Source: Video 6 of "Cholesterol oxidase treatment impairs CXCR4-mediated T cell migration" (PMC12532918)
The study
The authors treat human Jurkat T cells with cholesterol oxidase (ChOx, 25 U/mL, 2 h), which converts membrane cholesterol to cholestenone, and test CXCR4 organisation, signalling and cell migration.

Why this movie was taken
It is part of a set comparing untreated and ChOx-treated cells, on fibronectin alone or fibronectin plus the ligand CXCL12. This one should be ChOx plus CXCL12. Live Jurkat cells lacking their own CXCR4 transiently express CXCR4-AcGFP (green; spot brightness reflects receptor number). TIRF microscopy, evanescent field depth 90 nm, 100x objective, 37 °C. 500 frames, acquired and displayed at 10 frames/s, so about 50 s. Single panel; no scale bar or clock visible in the frames supplied.

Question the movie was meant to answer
How do CXCR4 particles at the membrane of a ChOx-treated cell exposed to CXCL12 move, and how bright are they?

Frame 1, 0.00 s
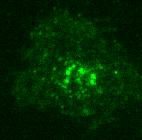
A Jurkat T cell is sitting on fibronectin, and CXCR4-AcGFP shows where the receptor lies within roughly 90 nm of the coated surface. CXCR4 is a G-protein-coupled receptor that steers T cells toward CXCL12. In other work, ligand binding activates Gi and also gathers single receptors and small groups into larger, less mobile nanoclusters, which help the cell sense chemokine direction. That reorganisation depends on membrane lipids and cortical actin. In this cell, which is probably the ChOx plus CXCL12 condition, much of the accessible cholesterol should have become cholestenone, so the test is whether ligand can still cluster and slow the receptor.

At the start, the cell has spread into a broad, irregular footprint carrying many faint, separate CXCR4 spots, consistent with particles of few receptors, over a dim haze of unresolved receptor. A few brighter particles stand apart, including one well out toward the cell edge. Near the centre, receptor is concentrated in several large patches, some joined into an arc. These are far bigger than single particles; they could be dense membrane aggregates, but I suspect endosomes or secretory compartments pressed close to the membrane, or tighter contact there. One frame cannot reveal mobility, nor whether CXCL12 or ChOx produced this pattern.

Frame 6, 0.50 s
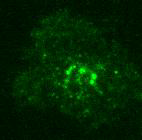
CXCR4 is already showing two kinds of behaviour within half a second. The bright particle toward the cell edge stays almost in place, as expected for a receptor group confined by cortical actin or held by a partner, although 0.5 s is too short to call it immobile. Most faint spots reappear in a different arrangement, which fits small, diffusing receptor particles. However, noise and single-fluorophore blinking would look similar, so I cannot trace individual paths.

The central patches keep their overall layout, so they are lasting structures rather than chance overlaps of moving receptors. Within them, the pair on one side shifts slightly and becomes two distinct round bodies, while the lower end of the opposite arc dims. This independent movement favours endosomes or secretory carriers just beneath the membrane, with small changes in depth altering their brightness, over one rigid membrane aggregate. A faint streak leading away from the pair might be a tubule, but it is too brief to establish transport.

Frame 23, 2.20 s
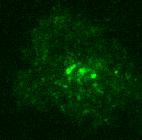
One receptor-filled compartment near the cell centre is reshaping and leaving the membrane zone, while its neighbours stay. The lower body of the pair weakens unevenly: it stretches at 1.4 s into a tail along the earlier faint streak, shrinks by 1.9 s, and is gone at 2.2 s, leaving only dim signal along that path. Bleaching should have dimmed its partner too. The body probably moved deeper into the cytoplasm or passed material along a tubule, as sorting endosomes do in other cells, or merged with its partner. I see no flash and outward spread, so fusion with the plasma membrane is less likely. The recurring streak makes a tubule more plausible than before.

The particle toward the cell edge has now held its place for 2.2 s, dipping at 1.4 s and recovering, which strengthens the case for confinement. The other bright particle, on the opposite side, is lost by 0.8 s; diffusion, blinking or bleaching could explain that. ChOx evidently has not made every receptor group mobile, if this is that condition.

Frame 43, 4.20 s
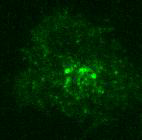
The central receptor compartments are remodelling within the thin zone next to the membrane while staying anchored as a group. The body that had a side extension loses most of it in steps: the extension thins to a separate dot and by 4.2 s the body is compact. The middle body lengthens from about 3.5 s toward its neighbour, nearly bridging it. Below the first body, a dim structure appears at 3.2 s and is elongated by 4.2 s. Endosomes or carriers tubulating and shifting in depth would fit, probably along microtubules.

At the lower cell margin, a spot that has been present since the start dims from about 3.7 s but stays where it is and grows no wider. Receptor there is probably held in place, or lies on a small membrane fold, with slight changes in depth altering its brightness. It shows no flash followed by spreading, so nothing suggests a vesicle fusing and releasing receptor.

The particle toward the cell edge remains in place, slightly dimmer, and a fainter one on the opposite side also holds its position throughout, so confinement is not unique to one receptor group.

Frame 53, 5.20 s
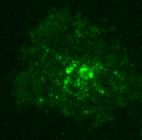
The central CXCR4 compartments are still exchanging shape with one another, and one change now looks reversible. The body that had become compact regains its side extension: by 4.5 s a bead-like chain links it to the neighbouring dot, and it persists to 5.2 s. The extension had therefore probably shifted slightly in depth or thinned rather than being cut off, as a tubule of a sorting endosome might.

Across from it, the middle body stays stretched toward its neighbour to about 4.6 s. The outer body then moves inward, most clearly after 4.7 s, and receptor signal fills the gap between them, rising by about half between 4.6 and 5.2 s. They could be tethering or starting to fuse, but both remain distinct, so simple crowding is equally possible.

Near the cell margin, a faint spot brightens in place from 4.6 s, peaks near 5.0 s and remains compact. Receptors gathering or a vesicle arriving could explain it. The confined particle toward the opposite edge still holds its place while its brightness fluctuates.

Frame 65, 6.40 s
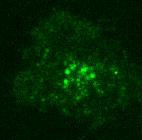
The crowded central CXCR4 compartments are separating again, which argues against the fusion I considered at 5.2 s. The outer body stays against its middle neighbour until about 5.6 s, then moves outward, and a darker gap opens by 6.0-6.4 s. They were probably tethered or merely crowded, although a brief exchange of receptor cannot be excluded.

On the other flank, the side extension pulls away from its parent body and by 6.0 s forms a separate, lumpy cluster. This could be a tubule breaking up, or its connection slipping deeper as before. The elongated structure below rounds up by 5.6 s and then brightens, so a carrier has probably contracted or settled closer to the membrane. Small puncta become more distinct between these bodies from 5.8 s, perhaps as small carriers enter the illuminated zone.

Beyond the outer body, a compact particle holds its place while flickering, consistent with continued confinement of some surface receptor; its brightness at 6.4 s alone does not show added receptors.

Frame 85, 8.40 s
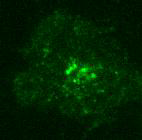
A second receptor-filled compartment is now leaving the zone next to the membrane. The carrier that had rounded up and brightened stays bright until about 7.6 s, then fades quickly, leaves only a weak remnant by 8.1 s and is gone at 8.4 s. Its neighbours remain bright, so bleaching alone cannot explain the loss. It probably moved deeper, and no spreading halo suggests fusion with the plasma membrane. A small punctum lights up beside it at about 6.6 s, a full second before the carrier fades, and brightens little as it goes, so most of the lost receptor was probably not handed to it.

The first body and the lumpy cluster reconnect from about 7.4 s and form one continuous rod by 8.1-8.4 s. This weakens the idea at 6.4 s that the tubule had broken up, and favours a connection that dips in and out of the illuminated layer, although fresh contact is possible. The outer body dims late, perhaps also by lifting away.

Beyond it, the compact surface particle still holds its place and is dimmer at 8.4 s, which flicker or bleaching could explain as well as receptor loss.

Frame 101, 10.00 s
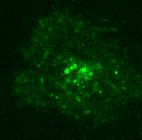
The central receptor compartments keep remodelling while holding together as a group. The rod formed at 8.4 s resolves into three bodies still in line; by 9.2 s the end one has rounded up, and at 10.0 s a narrow dim gap sets it apart. A beaded endosomal tubule would fit, but so would separate carriers crowded along one track, so the rod did not prove a continuous lumen.

The outer body stays bright through 9.2 s, so its dimming at 8.4 s was not lasting departure. It drifts back toward its middle neighbour and is weaker by 10.0 s. This repeats the earlier approach, suggesting reversible tethering or crowding, with no clear fusion.

The compact surface particle beyond it flickers and is bright again at 10.0 s in the same place, so its dimness at 8.4 s was not permanent bleaching or receptor loss. Other, fainter spots, including one between it and the lower cell margin, have kept recurring at their own sites since the first seconds and are probably also confined. Whether CXCL12 holds them there cannot be told from this cell alone.

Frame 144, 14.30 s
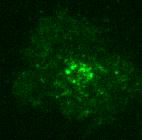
The central CXCR4 compartments cycle through crowding and separation again, and one site beneath the membrane is refilled. The outer and middle bodies blur into one broad patch from 10.7 to 12.2 s, then resolve into two by 12.6 s. By 14.3 s small lumps lie between them. Isolated surface spots do not dim in step with this, so a general loss of focus is unlikely, and repeated separation favours reversible contact over stable fusion.

Below the first body, about where a carrier vanished by 8.4 s, a round body builds up from 12.3 s, peaks near 12.9 s and is gone by about 14.2 s. The old carrier may have returned briefly from deeper cytoplasm, or another used the same track or docking site. The small punctum beside that site stays throughout.

Farther out, an elongated, beaded receptor structure that first became clear at about 5-6 s brightens again at the same place from 10.4 to 13.4 s, then weakens to a faint remnant. It could be a tubular carrier or a membrane fold that stays attached while shifting in depth.

The compact surface particle still holds its place after 14 s, as does the fainter one opposite, strengthening the case for lasting confinement in some receptor groups.

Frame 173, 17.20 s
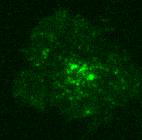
Another CXCR4 compartment is leaving the zone next to the membrane while others settle closer to it. The first body, bright at 14.3 s, fades steadily from then on, losing most of its excess by 16.6 s, and is only a dim remnant by 17.2 s, while the lumpy cluster beside it stays bright. Bleaching alone would not be so selective, so it probably moved deeper or passed receptor to a neighbour. At the same time the outer body changes from lumpy to compact and very bright, and the gap separating it from its middle neighbour clears, again against stable fusion. Contraction toward the surface could explain this without any added receptor.

Well away from this group, on the opposite flank, the elongated structure that had weakened by 14.3 s brightens again at the same site and becomes a small lobed patch that lasts to 17.2 s. The same membrane-bound body dipping back into the illuminated layer explains this more simply than a new carrier arriving.

The compact surface particle still flickers in place after 17 s, so its confinement outlasts this remodelling.

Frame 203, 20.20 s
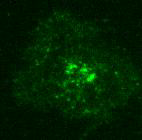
The central CXCR4 compartments go through another cycle of contact and separation, and the outer body's brightness proves readily reversible. Compact at 17.2 s, this body spreads and dims by 17.7-18.2 s, joins its middle neighbour through a bridge of signal at 18.2-18.7 s, then brightens and stands apart again by 19.7 s. Recovery this fast fits a flexible endosome or carrier rocking in depth and changing shape, rather than lasting loss or gain of receptor; brief exchange through the bridge remains possible.

Beside the lumpy cluster, about where the first body faded, a lobe strengthens by 19.7-20.2 s. That body has perhaps partly returned, so its departure may have been temporary.

The lobed patch on the opposite flank thins from 18.2 s to little more than one dot by 19.7 s. This dot remains at the long-occupied site, so the structure has contracted or tilted out of the illuminated layer rather than dispersed.

The compact surface particle remains confined after 20 s, still flickering.

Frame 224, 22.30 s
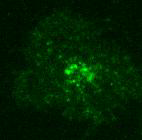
The central CXCR4 compartments are still changing shape and depth independently of one another. The outer body stays compact until 20.6 s, then spreads and dims by 20.9-21.2 s into a haze touching its middle neighbour. It becomes narrower and elongated by 22.0-22.3 s without regaining its earlier brightness. This is another partial lift or change of shape, and the two bodies can still be told apart, so stable fusion remains unsupported.

On the other flank, the lobe near the first body's former site strengthens steadily through the interval into a compact, bright body. A compartment settling toward the membrane explains this better than simple bleaching. It supports the first body's return, although another carrier may have taken that place. The small puncta below it persist.

The compact surface particle holds its site throughout. It dims briefly at 22.3 s, just after a bright flicker at 22.2 s, but does not leave, which fits fluctuation among the few receptors it holds. A spot that is brighter in that frame lies too far away to be the same particle and belongs to another lasting site.

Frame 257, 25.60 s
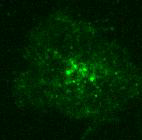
The system now shows directed outward movement of receptor-bearing membrane, alongside more remodelling near the centre. On the inner side of the opposite flank, a spot at a lasting faint site just outside the central group brightens from 24.4 to 25.1 s. It then travels outward from 25.0 s, covering a few spot-widths in little over half a second and dimming as it goes, while a weaker spot stays behind at the starting place. A persistent outward run at this speed fits a carrier on a microtubule better than free diffusion, although the track itself is unlabelled.

Within the group, the outer body contracts by 22.8 s, stays mostly bright, and by 25.6 s is a small round body clearly apart from its middle neighbour, which has broken into a lumpy group. Their crowding at 22.3 s again ended without lasting fusion. The lumpy cluster on the other flank gathers by 24.0 s, then from 25.0 s sends out a narrow extension, probably another tubule. A gap separates it from the travelling spot, so I cannot say that one supplied the other.

The compact surface particle stays in its place, so its confinement now exceeds 25 s. A faint, thin process extends beyond the lower margin and seems to shift position between 24.0 and 25.6 s. It could be a filopodium or retraction fibre carrying receptor-bearing membrane.

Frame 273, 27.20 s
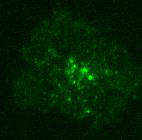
The carrier that set out at 25.0 s finishes its outward run and settles beside a receptor structure already waiting there. By 26.2 s it lies next to the dot at the long-occupied outlying site and brightens until 26.8 s. At 27.0-27.2 s it dims and stretches back along its path, leaving the dot. The two may be touching or exchanging membrane, but they stay distinct, and no signal spreads outward as it would after fusion with the plasma membrane.

The central compartments swap prominence again. The body that had returned near the first body's site stays bright to about 26.5 s, then weakens and is only faint lumps by 27.2 s. Its neighbours do not dim with it, so bleaching is unlikely; it probably moved deeper again or broke up. Meanwhile the lumpy middle group contracts into a compact, bright body by 27.2 s, still separate from the outer one, which needs no added receptor. The narrow extension remains as a beaded line, its outer end a separate dot by 27.2 s.

The compact surface particle still flickers in place, so its confinement continues. The thin process below the margin is faint at 27.2 s.

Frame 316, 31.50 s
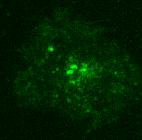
The travelling carrier and the outlying receptor structure now act as one body that gathers against the membrane. The stretched signal left at 27.2 s rounds up at the outlying site by 27.6-28.0 s and stays there, becoming more than twice as bright by 31.5 s. A carrier docked on, or merged with, the older structure and settling closer to the surface would explain this; receptor gathering there is also possible. No spreading suggests fusion with the plasma membrane.

Near the centre, receptor returns near the first body's site while the outer body lifts or spreads away. The faint lumps strengthen at 27.9 s, align into a bright rod by 28.6-29.4 s, then resolve into two compact bodies by 31.5 s. Carriers rising toward the membrane and briefly touching would explain this, as would a constricting tubule. The outer body dims from 27.9 s, reappears at 29-30 s, is stretched outward by 30.8 s and is only haze at 31.5 s; its neighbours persist, so bleaching alone is unlikely. The earlier beaded extension has lost its outer end, probably by retracting or moving deeper.

The compact surface particle is still confined after 31 s. The process below the margin is visible again by 28.6-30.8 s.

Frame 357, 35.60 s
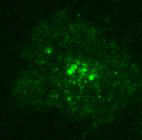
The outer CXCR4 compartment gathers again beside the membrane, so its loss at 31.5 s was another temporary excursion. Its haze persists at 32.2 s and becomes short streaks by 32.9 s. A spot then forms at the far end at 33.6 s, briefly has a tail at 34.9 s, and is compact and bright by 35.6 s. A stretched endosome contracting as it settles toward the surface would fit, though a different carrier could have taken the place. The middle body meanwhile becomes grainier and weaker, and the two bodies near the first body's site touch again, forming a short rod.

The distant patch reaches its greatest brightness at about 33-34 s, often as two touching lobes, then dims by 35.6 s. It also creeps slowly outward, far more slowly than the carrier's run at 25 s, and the central bodies do not shift with it. In spreading fibroblasts cortical actin flows inward (PMC9719539), so actin drag is an unlikely cause; slow transport, or a shift in balance between the two lobes, fits better.

The compact surface particle remains confined after 35 s, still flickering.

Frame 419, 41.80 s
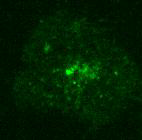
The outer CXCR4 compartment lifts or spreads away from the membrane again, so its gathering at 35.6 s was brief. It dims by 36.6 s, draws out into a tapered streak at 37.7 s and partly rounds up by 39.7 s. It then broadens toward its middle neighbour at 40.8 s, and by 41.8 s the two form one patchy haze. Earlier contacts like this came apart, so overlap is likelier than fusion. On the other flank, the lower half of the rod stays compact and bright while its partner weakens to a thin, beaded arm. The compartments probably still change depth separately, since general bleaching or defocus would dim both flanks. From about 40 s a thin line of receptor begins to run from the group toward the lower margin, probably a tubule or a membrane fold.

The distant patch creeps farther outward, dimming and lengthening. This continues against the inward direction expected of cortical actin, so slow transport or a shifting membrane fold remains likelier.

The spot at the lower margin, present since the start, fades out at about 40 s, so receptor held at one place for tens of seconds can still be lost, lifted or bleached. The compact surface particle flickers but is back at its site at 41.8 s, and a fainter confined spot nearer the centre shifts only slightly.

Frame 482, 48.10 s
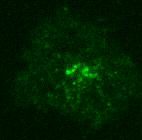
The outer CXCR4 compartment settles beside the membrane again, so its haze at 41.8 s was one more temporary excursion. The middle body emerges first, at 42.8 s, and blurs at 43.9 s. Lumps reappear by 45.0 s, the middle body strengthens by 46.0-47.0 s, and at 48.1 s the outer one is a bright rod joined to it. A flattening endosome or tubule would fit; earlier contacts came apart, so I would not call this fusion. On the other flank, the thin arm gathers into a compact body by 45.0 s, then narrows into a chain touching its bright partner. The thin line toward the lower margin strengthens and holds its place, so it is a lasting structure.

The distant patch stops creeping outward from about 42 s, stays bright to 45 s, then fades over some three seconds at a fixed site until it is almost gone. It probably lifted away from the membrane; a fusing vesicle would have flashed and spread, and bleaching alone would not dim it so much faster than the rest of the cell.

The compact surface particle is faint but in place at 48.1 s. A spot near the lower margin now lies clearly away from the former confined site, so that receptor group either escaped or was replaced by another.

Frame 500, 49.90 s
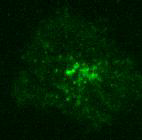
The outer CXCR4 compartment pulls away from its middle neighbour within 0.3 s, so the joined rod at 48.1 s was another brief contact, not stable fusion. It contracts into a bright, compact body by 48.4 s, then broadens from 49.0 s as haze and small lumps fill the gap again. On the other flank, the chain thickens into one rod by 48.7-49.0 s, and its upper end rounds up at 49.9 s. The thin line of receptor toward the lower margin, present since about 40 s, persists to the end and is probably a tubule or membrane fold.

The compact surface particle dims in the last 0.4 s but still marks its site in the final frame, and the fainter one opposite also remains. The displaced spot near the lower margin stays put until about 49.2 s, then vanishes. Some receptor groups therefore remained confined for the full 50 s among faint, changing spots. The confined spots have lost about half their brightness, more than the surrounding haze, as expected if held receptors bleach without being replaced. One cell cannot credit this confinement to CXCL12 or cholesterol loss.

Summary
CXCR4 guides T cells toward CXCL12. In other work, CXCL12 coated on the glass gathers the receptor into large, mostly immobile nanoclusters and also drives its internalisation (PMC11383527). In this spread Jurkat cell, the receptor appears in three forms within about 90 nm of the fibronectin: faint, changing spots over a haze, particles that hold their sites, and large bodies near the cell centre. The bodies, probably endosomes or secretory carriers, remodel throughout. One leaves the illuminated layer by 2.2 s and another by 8.4 s. Neighbours touch and separate repeatedly (5.2-6.4, 10.7-12.6, 18.2-19.7 and 48.1-48.4 s), without clear lasting fusion, and the outer body fades and returns several times (31.5-35.6 and 41.8-48.1 s). At 25.0-26.2 s a carrier runs outward from beside the group to an older outlying structure, and from 27.6 s the two form a bright patch that lasts about 20 s. The haze loses about a quarter of its signal, as does the central group, probably largely through bleaching, while the footprint shows no migration.

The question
The movie answers this partly. Some CXCR4 particles are confined: the compact one keeps its site to the final frame, and roughly a dozen sites outside the large bodies are occupied in more than 60% of frames. Most other spots are faint and change from frame to frame; they cannot be linked reliably, so I give no mobile fraction or diffusion rate. Brightness is relative without single-AcGFP calibration. The central bodies are too large to count as single particles. Among the sibling movies, identified by file order, the CXCL12 cell without ChOx also has bright central bodies and many fixed sites, whereas the two ligand-free cells show neither clearly. That hints that ligand responses of this kind survive ChOx, but there is one cell per condition and the ligand-free cells are brighter and more crowded. In untreated cells CXCL12 raised the immobile fraction from about 17% to 30% (PMC9315926); whether ChOx blunts that needs tracks from many cells.

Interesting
First, the central receptor bodies change brightness independently and reversibly. Their presence in both CXCL12 movies and absence from both ligand-free ones fits receptor internalised after ligand binding, though differences in expression could also explain it. I am fairly confident they are intracellular, but not of their identity. Rab5, Rab11 and Golgi markers, a surface-only CXCR4 label and an endocytosis block would test this.

Second, the compact particle and other fixed spots lose about half their brightness or more, against about a quarter for the haze. Receptors held in place and bleaching without exchange would explain this. The anchor could be actin, a clathrin-coated pit, surface-bound CXCL12 or membrane stuck to the glass. The fixed position is well supported, the cause is not. Bleaching of a small area, clathrin and actin labels and latrunculin would help.

Third, a carrier ran outward in about a second, joined an older structure, and the resulting patch crept slowly outward until 42 s before fading from 45 to 48 s. Cortical actin usually flows inward in spread cells, so microtubule transport is likelier for the fast run; for the slow creep, a shifting membrane fold is equally possible. I am fairly confident of the run and much less of the merger. Microtubule and membrane markers could distinguish these.

